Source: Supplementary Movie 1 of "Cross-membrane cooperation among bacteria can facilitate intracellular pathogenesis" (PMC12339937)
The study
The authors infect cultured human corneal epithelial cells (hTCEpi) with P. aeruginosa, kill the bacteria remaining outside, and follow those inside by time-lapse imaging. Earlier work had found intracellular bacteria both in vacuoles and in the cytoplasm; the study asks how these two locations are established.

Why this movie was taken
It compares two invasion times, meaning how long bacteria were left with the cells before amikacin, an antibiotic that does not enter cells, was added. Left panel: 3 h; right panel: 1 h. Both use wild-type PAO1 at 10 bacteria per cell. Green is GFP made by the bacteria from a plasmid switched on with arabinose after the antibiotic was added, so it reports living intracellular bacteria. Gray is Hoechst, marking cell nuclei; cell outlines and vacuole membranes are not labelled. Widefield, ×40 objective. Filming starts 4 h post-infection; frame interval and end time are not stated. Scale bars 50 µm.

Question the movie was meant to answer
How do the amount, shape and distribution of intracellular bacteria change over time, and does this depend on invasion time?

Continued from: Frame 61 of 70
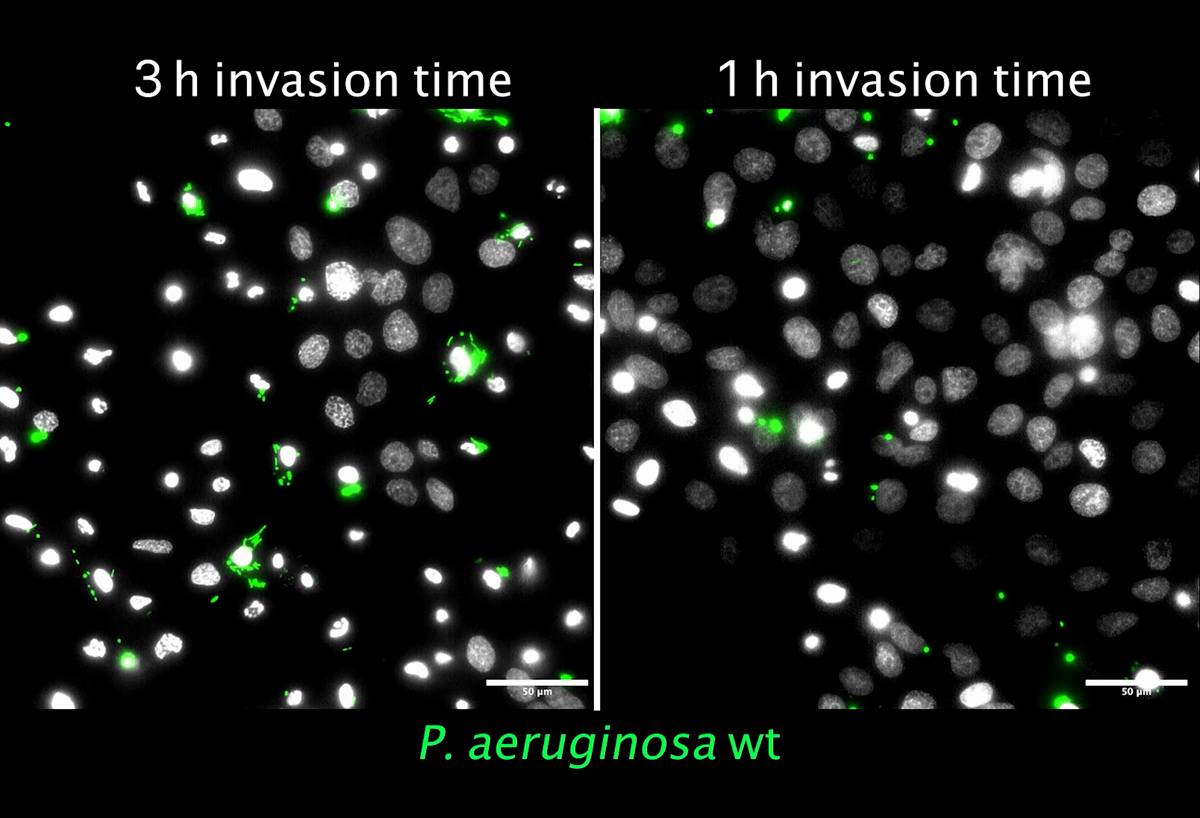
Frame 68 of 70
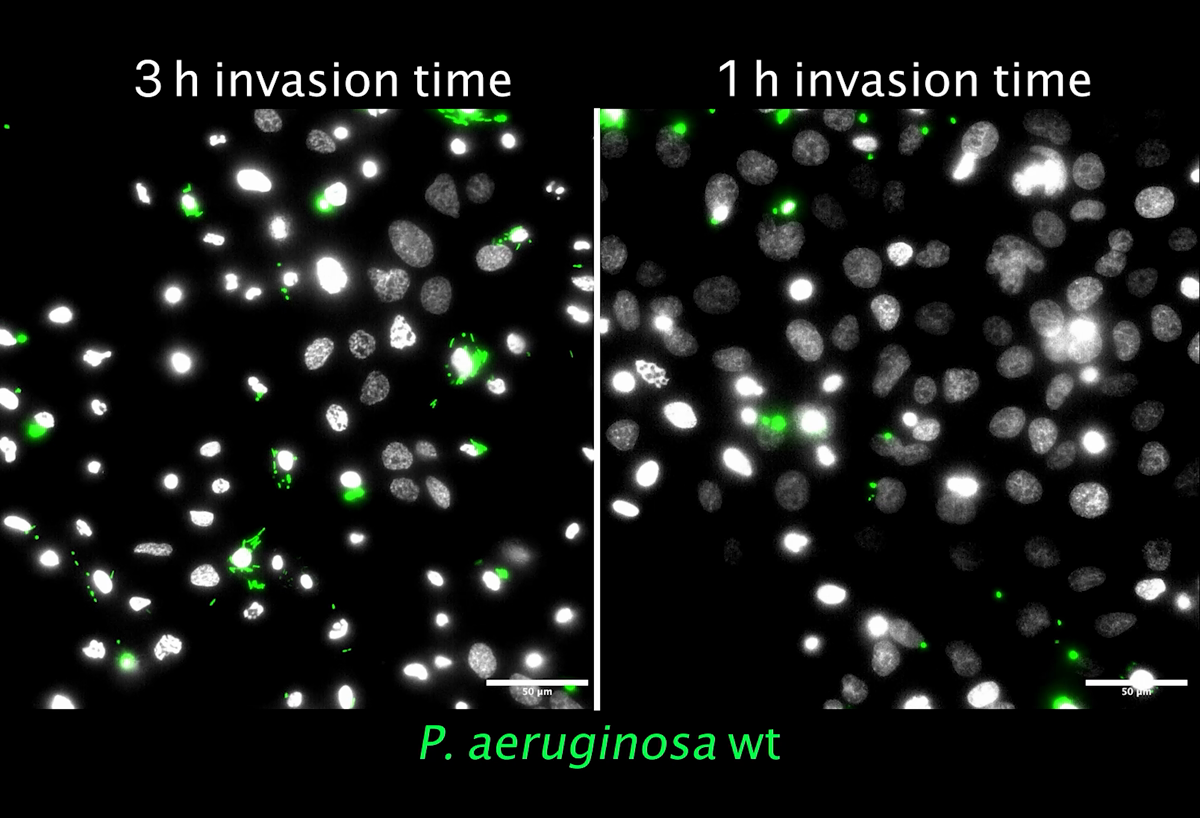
Most hosts of round foci after 3 h invasion have now died. Near the top of the field, the coarsening nucleus brightens and then condenses into a compact mass, confirming the early damage suspected before; another focus-bearing host at the side of the field follows, its two foci merging into one larger, hazier mass as its nucleus condenses. No rods visibly leave either set. One focus near the lower corner still lies beside smooth nuclei. The rod swarms lose further area, the lower one by about a fifth, consistent with bacteria losing GFP or detaching in dead hosts.

GFP-negative 3 h cells die too. The large clumped nucleus becomes smaller and uniformly bright, while a smooth neighbour passes through coarse clumping, showing stepwise chromatin collapse.

After 1 h, the tight foci keep growing beside their dim nucleus, so a living host still supports compact bacteria. Several scattered nuclei without obvious GFP condense and one becomes a bright, coarse mesh. Roughly twice as many nuclei are condensed in the 3 h field as in the 1 h field, yet in neither are visible bacteria needed for death.

The faint rod over a 1 h nucleus is gone at the next time point and shows no growth. The two bright nuclear bodies draw together into one, so lasting apoptotic fragmentation is not shown.

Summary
*P. aeruginosa* survives inside corneal epithelial cells in two visible forms: scattered rods, as expected in cytoplasm, and compact round foci, as expected in vacuoles. Filming starts 4 h post-infection. Each image is held for three or four frames, so the 70 frames contain only 21 time points; related films are hourly to 24 h (PMC9765609, PMC8853526), so a step is probably about 1 h. At frame 1 bacterial GFP is almost absent, probably because induction has only just begun. By frame 5 live rods appear, mainly after 3 h invasion, and through frame 21 they multiply into swarms around individual nuclei while most neighbours stay GFP-negative. Each large swarm stops expanding as its host nucleus shrinks or condenses (frames 18–21), and by frame 68 has lost about 45% of its peak area. Round foci, present in both conditions, keep enlarging beside intact nuclei, and those followed beside dead hosts mostly stop growing, without visibly releasing rods.

Host nuclei clump and condense early and widely after 3 h invasion (frames 5–21). After 1 h, deaths accumulate mainly after frame 31, and many nuclei remain intact at the end. About half of the condensed 3 h nuclei, and most of the 1 h ones, have no visible bacteria within 10 µm.

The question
Partly answered. Amount, shape and distribution all differ with invasion time. After 3 h, many more live bacteria appear, and rods expand through several host cells (frames 5–21); total GFP area peaks near frames 21–25 and then falls by about a fifth. Round foci occur as well. After 1 h, early isolated rods and specks give way to few, mostly round foci that grow steadily: GFP area away from the field edges rises about eightfold from frame 11 to frame 68, still about a third of the 3 h area. No large rod swarm develops in view, although a bacterial mass at the edge (frames 55–68) cannot be resolved. Longer invasion therefore favours a cytoplasm-like population that grows fast and stops early, while shorter invasion leaves mainly vacuole-like bacteria that grow slowly for longer. Location is inferred from shape, without a membrane marker. GFP accumulation and blur are mixed with growth, and one field per condition, with different cell density, cannot establish the size of the effect.

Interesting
1. Many GFP-negative cells die, earlier after 3 h (frames 5–68). Toxins injected from outside before amikacin, dark or dead intracellular bacteria, or light and dye stress could be responsible. Earlier work also saw unoccupied cells die, and conditioned medium did not speed death (PMC10597407). The observation is firm, its cause open. Test: uninfected imaged controls, type III secretion mutants and a constitutive bacterial label.

2. Some heavily colonised hosts keep round nuclei at frame 11 while some uncolonised neighbours have condensed, even though condensation is somewhat commoner beside GFP. ExoS is known to delay death of invaded corneal cells (PMC8853526), or such cells may simply be the ones in which bacteria could multiply. Low to moderate confidence. Test: track single-cell load and death time in wild-type and *exoS* mutant infections, with caspase and membrane-integrity reporters.

3. Growth seems to end with the host in both forms. Swarms stop and shrink after nuclear collapse (frames 18–68); mid-field 3 h foci multiply their GFP about fivefold from frame 21 to frame 38, when the nucleus condenses, then level off after frame 41; a 1 h focus stops growing once its host condenses (frame 21) and later dwindles, while foci beside a living nucleus grow to frame 68. Leaky dead hosts may admit amikacin, as reported for cytoplasmic bacteria (PMC8853526), and bacteria in dead hosts later lose GFP (PMC10597407); lost nutrients or display saturation could look similar. Moderate confidence for the timing, low for the cause. Test: remove amikacin after initial killing, and add membrane-integrity dye, bacterial viability dye and a vacuole marker such as LAMP1.

